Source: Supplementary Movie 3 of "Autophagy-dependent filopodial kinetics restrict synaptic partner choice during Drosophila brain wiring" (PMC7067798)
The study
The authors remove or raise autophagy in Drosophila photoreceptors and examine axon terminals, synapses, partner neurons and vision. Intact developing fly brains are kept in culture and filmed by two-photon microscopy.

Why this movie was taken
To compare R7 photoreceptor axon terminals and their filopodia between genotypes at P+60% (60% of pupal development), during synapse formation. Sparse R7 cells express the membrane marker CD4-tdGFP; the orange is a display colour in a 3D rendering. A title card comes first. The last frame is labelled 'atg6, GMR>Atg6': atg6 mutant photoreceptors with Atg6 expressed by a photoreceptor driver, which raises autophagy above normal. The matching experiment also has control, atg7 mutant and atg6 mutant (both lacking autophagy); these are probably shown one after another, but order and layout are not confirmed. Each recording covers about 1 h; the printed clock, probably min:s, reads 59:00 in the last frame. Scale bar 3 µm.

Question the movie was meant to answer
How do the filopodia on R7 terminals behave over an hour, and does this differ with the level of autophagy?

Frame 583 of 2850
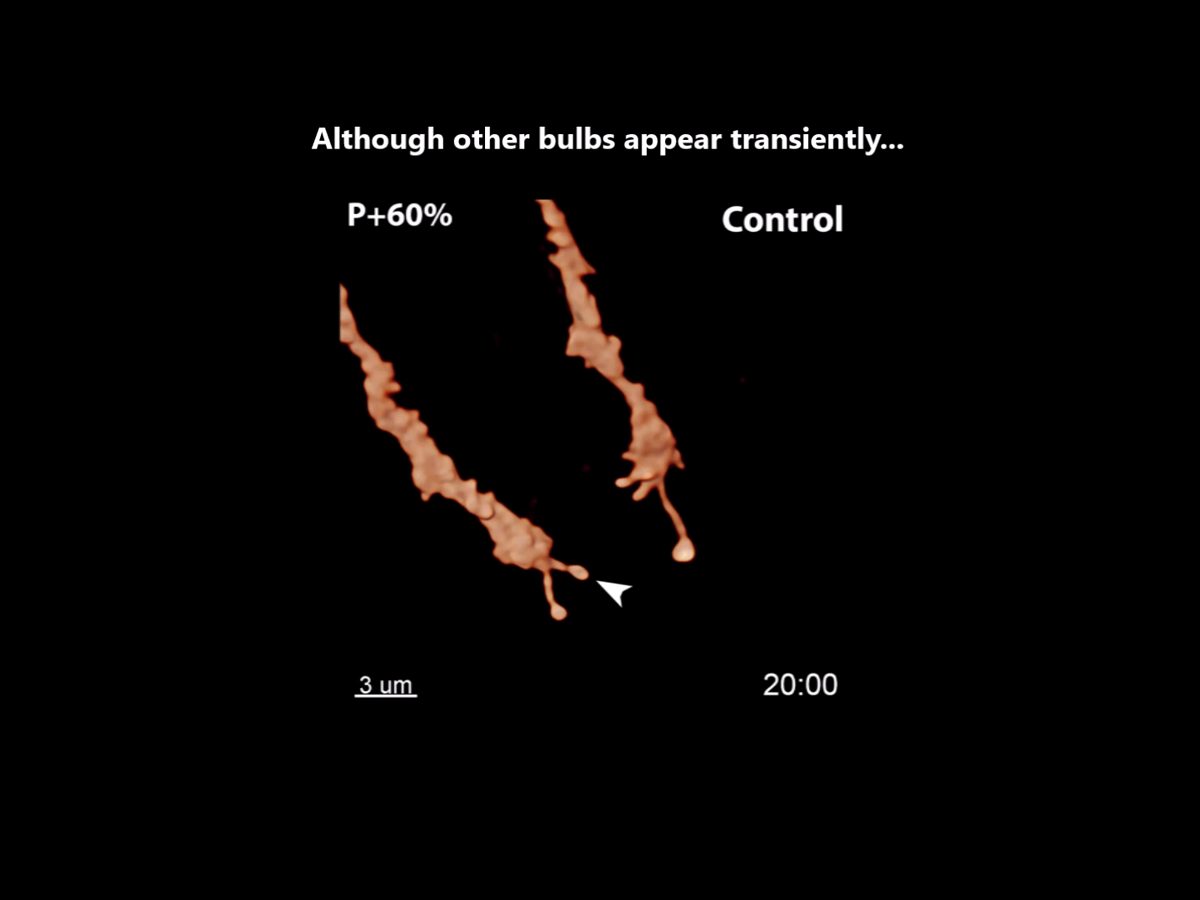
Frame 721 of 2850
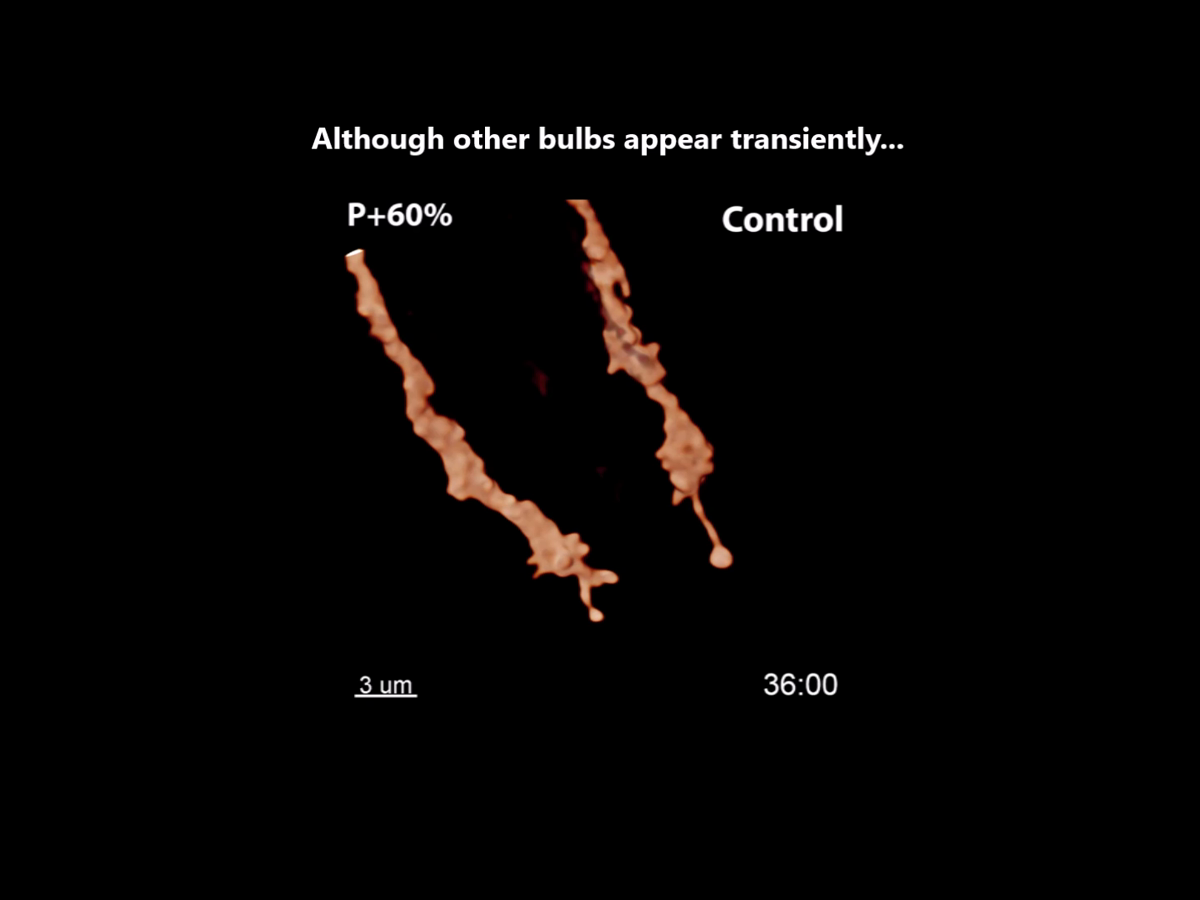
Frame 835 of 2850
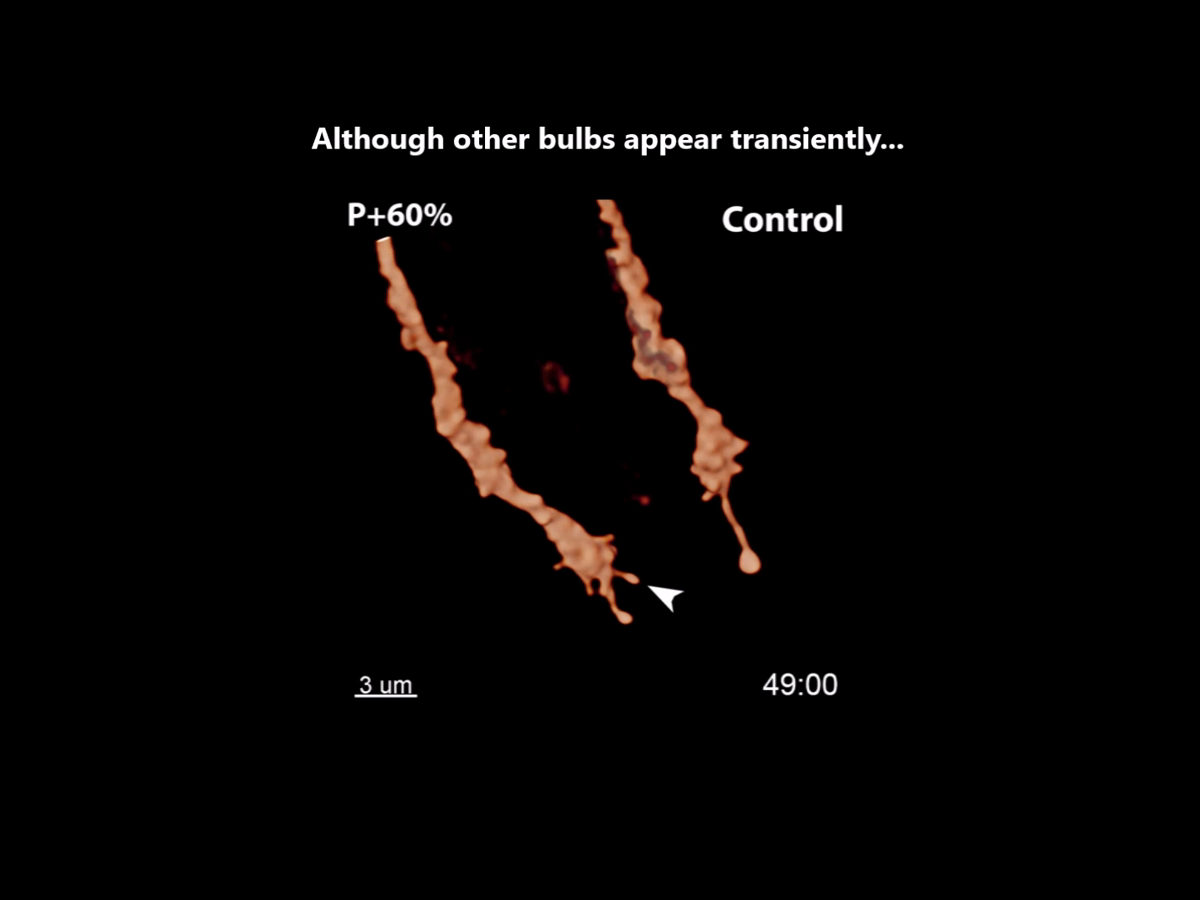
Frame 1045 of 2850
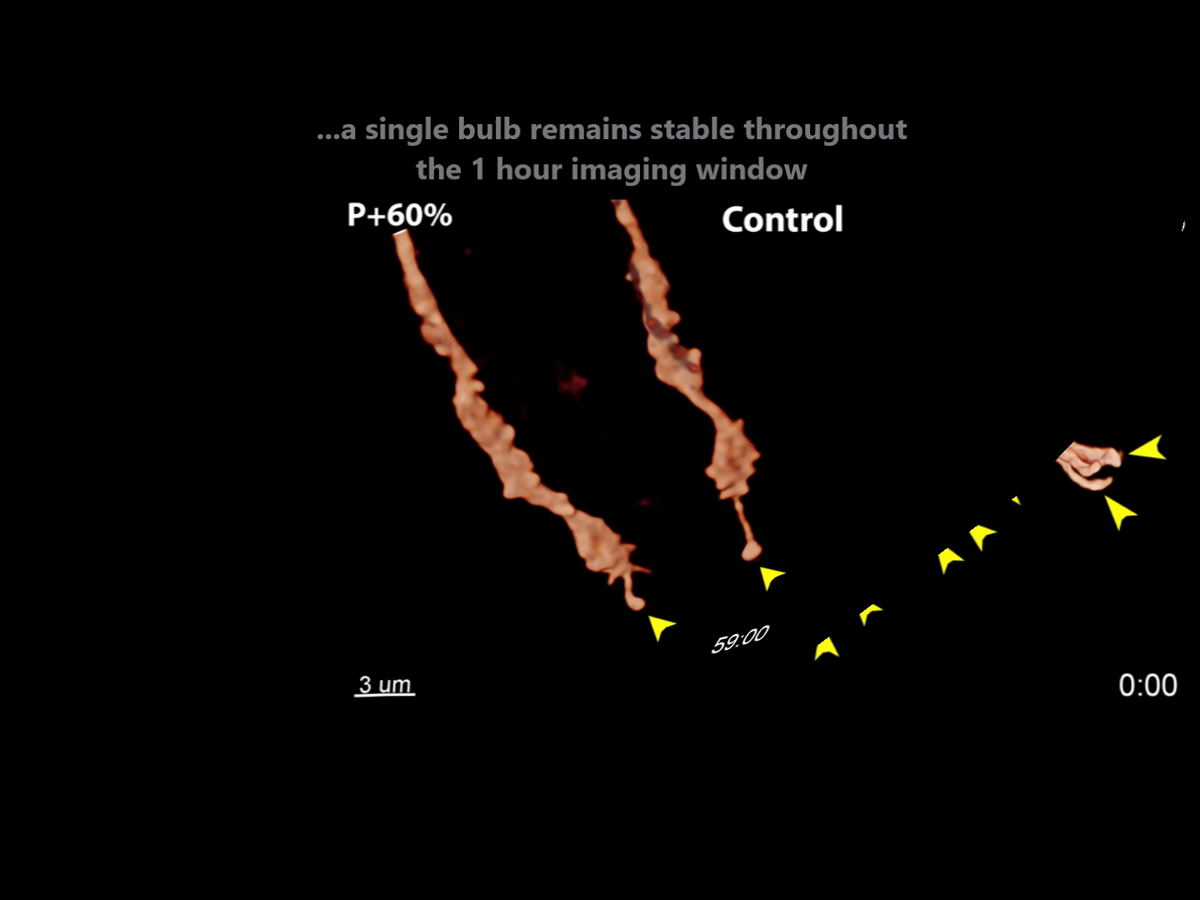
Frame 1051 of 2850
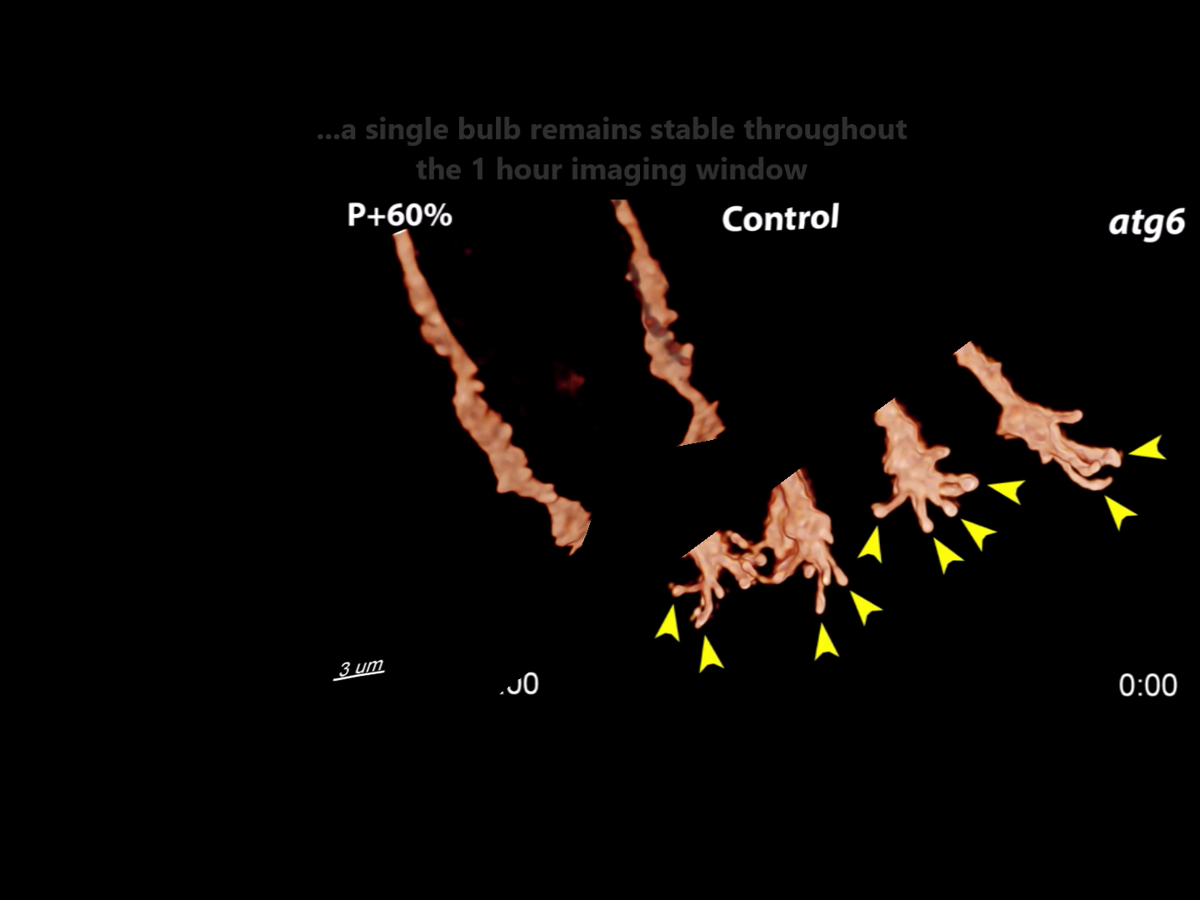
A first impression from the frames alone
A bulb loses size just before a rival forms, stays small after the rival fails, and the rival is rebuilt near the same place. Seen: the main bulb shrinks from about 1.0 to 0.65 µm between 16 and 18 min. A rival bulb is present at 20 min, collapses at about 38, is back by 46 to 49 and is gone by 56. The main bulb neither recovers nor shrinks further. Established: competition for scarce seeding proteins has been proposed to limit bulb number. Inference: material may pass one way to the rival and then be lost rather than returned, as local degradation would predict, while the membrane site keeps a memory such as residual actin regulators or a nearby partner. It is one episode.

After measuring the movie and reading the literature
A stable nerve-tip bulb suddenly deflates once
In one of two normal fly photoreceptor endings filmed, the long-lived bulb on a fine protrusion lost about two thirds of its apparent volume within two minutes, one minute before the tip of an already existing neighbouring protrusion swelled, but the sizes of the two showed no relation at other times.

The claim that the bulb's material went to a rival is not supported. It would need repeated episodes, coupling between tips, and labelled seeding factors. There is one episode in two control terminals. Over the hour the two tips' sizes are unrelated (Spearman -0.07, n 53 min), and the lagged correlation of their changes, -0.44, falls to -0.18 when that episode is removed. No marker is available in this movie.

What is seen is one abrupt size change. R7 terminals at this stage carry one or two filopodia with bulbous tips, thought to seed synapses, and the movie labels the left control terminal's main bulb stable. It persists, but shrinks. For 16 min it is 0.99 µm across. At 17 min the filopodium appears as one thick bright rod. At 18 min a thin stalk carries a 0.6 µm bulb. The step is about six times the ordinary minute-to-minute variation. The right terminal's bulb in the same image does not shrink, so brightness, focus or threshold are not the cause. At 19 min the side filopodium's tip is a 0.65 µm bulb, lasting to about 37-38 min. The order first reported is therefore right.

Three parts are wrong. The side filopodium stands from about 5 min, so nothing new forms. A process remains there after its bulb fails, so the weak second swelling needs no local memory. And the main bulb partly recovers, from 12.4 px at 35-50 min to 14.6 px at 51-59, while the right bulb is flat. Nor does the first rival's collapse feed it, since it stays smallest for another 12 min.

The cause is untested. The rod suggests bulk return of membrane and cytoplasm down the stalk, but apparent volume rises in that minute from 0.95 to 1.25 µm³, so inflow, an overlapping process or smear must contribute. Movie 2's autophagosome-linked loss takes many minutes and removes the filopodium.

Elsewhere, one atg7 tip tracked for 60 min shows no event and another none believed real in its 26 usable minutes; a third track failed. atg6 and rescue terminals were only viewed. The two other movies cannot test it.

The paper already marks the transient bulb and models competition with accumulation and release. Fig. 5b shows transient bulbs at several positions beside a persistent one; Supplementary Figs 5c and 9 give stability and numbers, not sizes. What remains is one unplotted size trace. Per-minute bulb volumes from raw stacks of many control terminals would decide whether stable bulbs deflate at all regularly. The 2019 competition paper could not be opened.

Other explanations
1. Competition for, or transfer of, a limited resource. For: opposite changes at 17-19 min; main bulb regrows at 51-59 min as the side tip fades (1 event each way). Against: no relation over the hour; the rival's collapse at 38-39 min gives no regrowth for about 12 min, and the main bulb slips from 14.1 to 12.4 px. CD4-tdGFP marks membrane, not seeding factors. About 0.15.
2. Autophagic degradation in the main bulb. For: autophagosomes form at bulb tips before collapse. Against: in S2 loss takes many minutes and the filopodium goes; here about 2 min and it stays. Untested. About 0.1.
3. Display artefact at 17 min: another process overlapping the stalk, or smear during the z-stack. For: white highlights and thick overlapping processes occur at other times (10, 41, 45 min). Against: bulb size is stable for many minutes either side. About 0.35 for the rod, under 0.1 for the shrinkage.
4. Replacement of one filopodium by another at the same place during 17 min: not excluded at 1-min sampling; the tip moves only 2-4 px. About 0.1.
These concern different parts (rod, shrinkage, coupling) and need not sum to 1.

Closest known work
Nearest opened: PMC7067798, the source paper (text by keyword, figures listed): same movie, transient and stable bulbs, limiting-resource model with release. Left over as new: one unplotted size trace of a 'stable' bulb with an abrupt partial deflation and partial regrowth.
PMC4728134, Özel 2015 (opened by keyword): describes late stable R7 filopodia with bulbous tips; no size exchange in passages returned.
PMC10472837 (opened by keyword): review of autophagy in synapse formation; none returned.
PMC12931088 (opened by keyword): filopodia tracing in R7 two-photon data; no bulb volume analysis in passages returned.
Not opened: Özel 2019, Dev Cell, on filopodial competition for seeding factors (not returned by two searches; known only through the source paper and supplement reference). It is the closest concept and could contain similar examples.

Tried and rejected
Global dimming, focus or threshold: rejected by the right bulb. Repeated or spliced frames: about one new image per printed minute; 17 min has its own clock. One-way loss: rejected by regrowth. Place memory: unnecessary. Coupling: no level correlation; lagged step correlation falls from -0.44 to -0.18 without the event. Positive step correlations also appear with the main bulb one minute behind the side tip (0.28, or 0.30 without the event), which is the wrong sign for exchange. Volume balance: side tip gains very roughly 0.1-0.2 µm³ (from diameter) against about 0.58 lost; apparent volume rises at 17 min, so no balance. atg7 tracking: T1 tip stable; T3 bulb usable only to 26 min, its 6.0 px value at 18 min is taken as a segmentation fault because the bulb looks unchanged; T2 track jumped to another structure and is discarded. Side-tip widths before 6 and at 43-44 min not used.

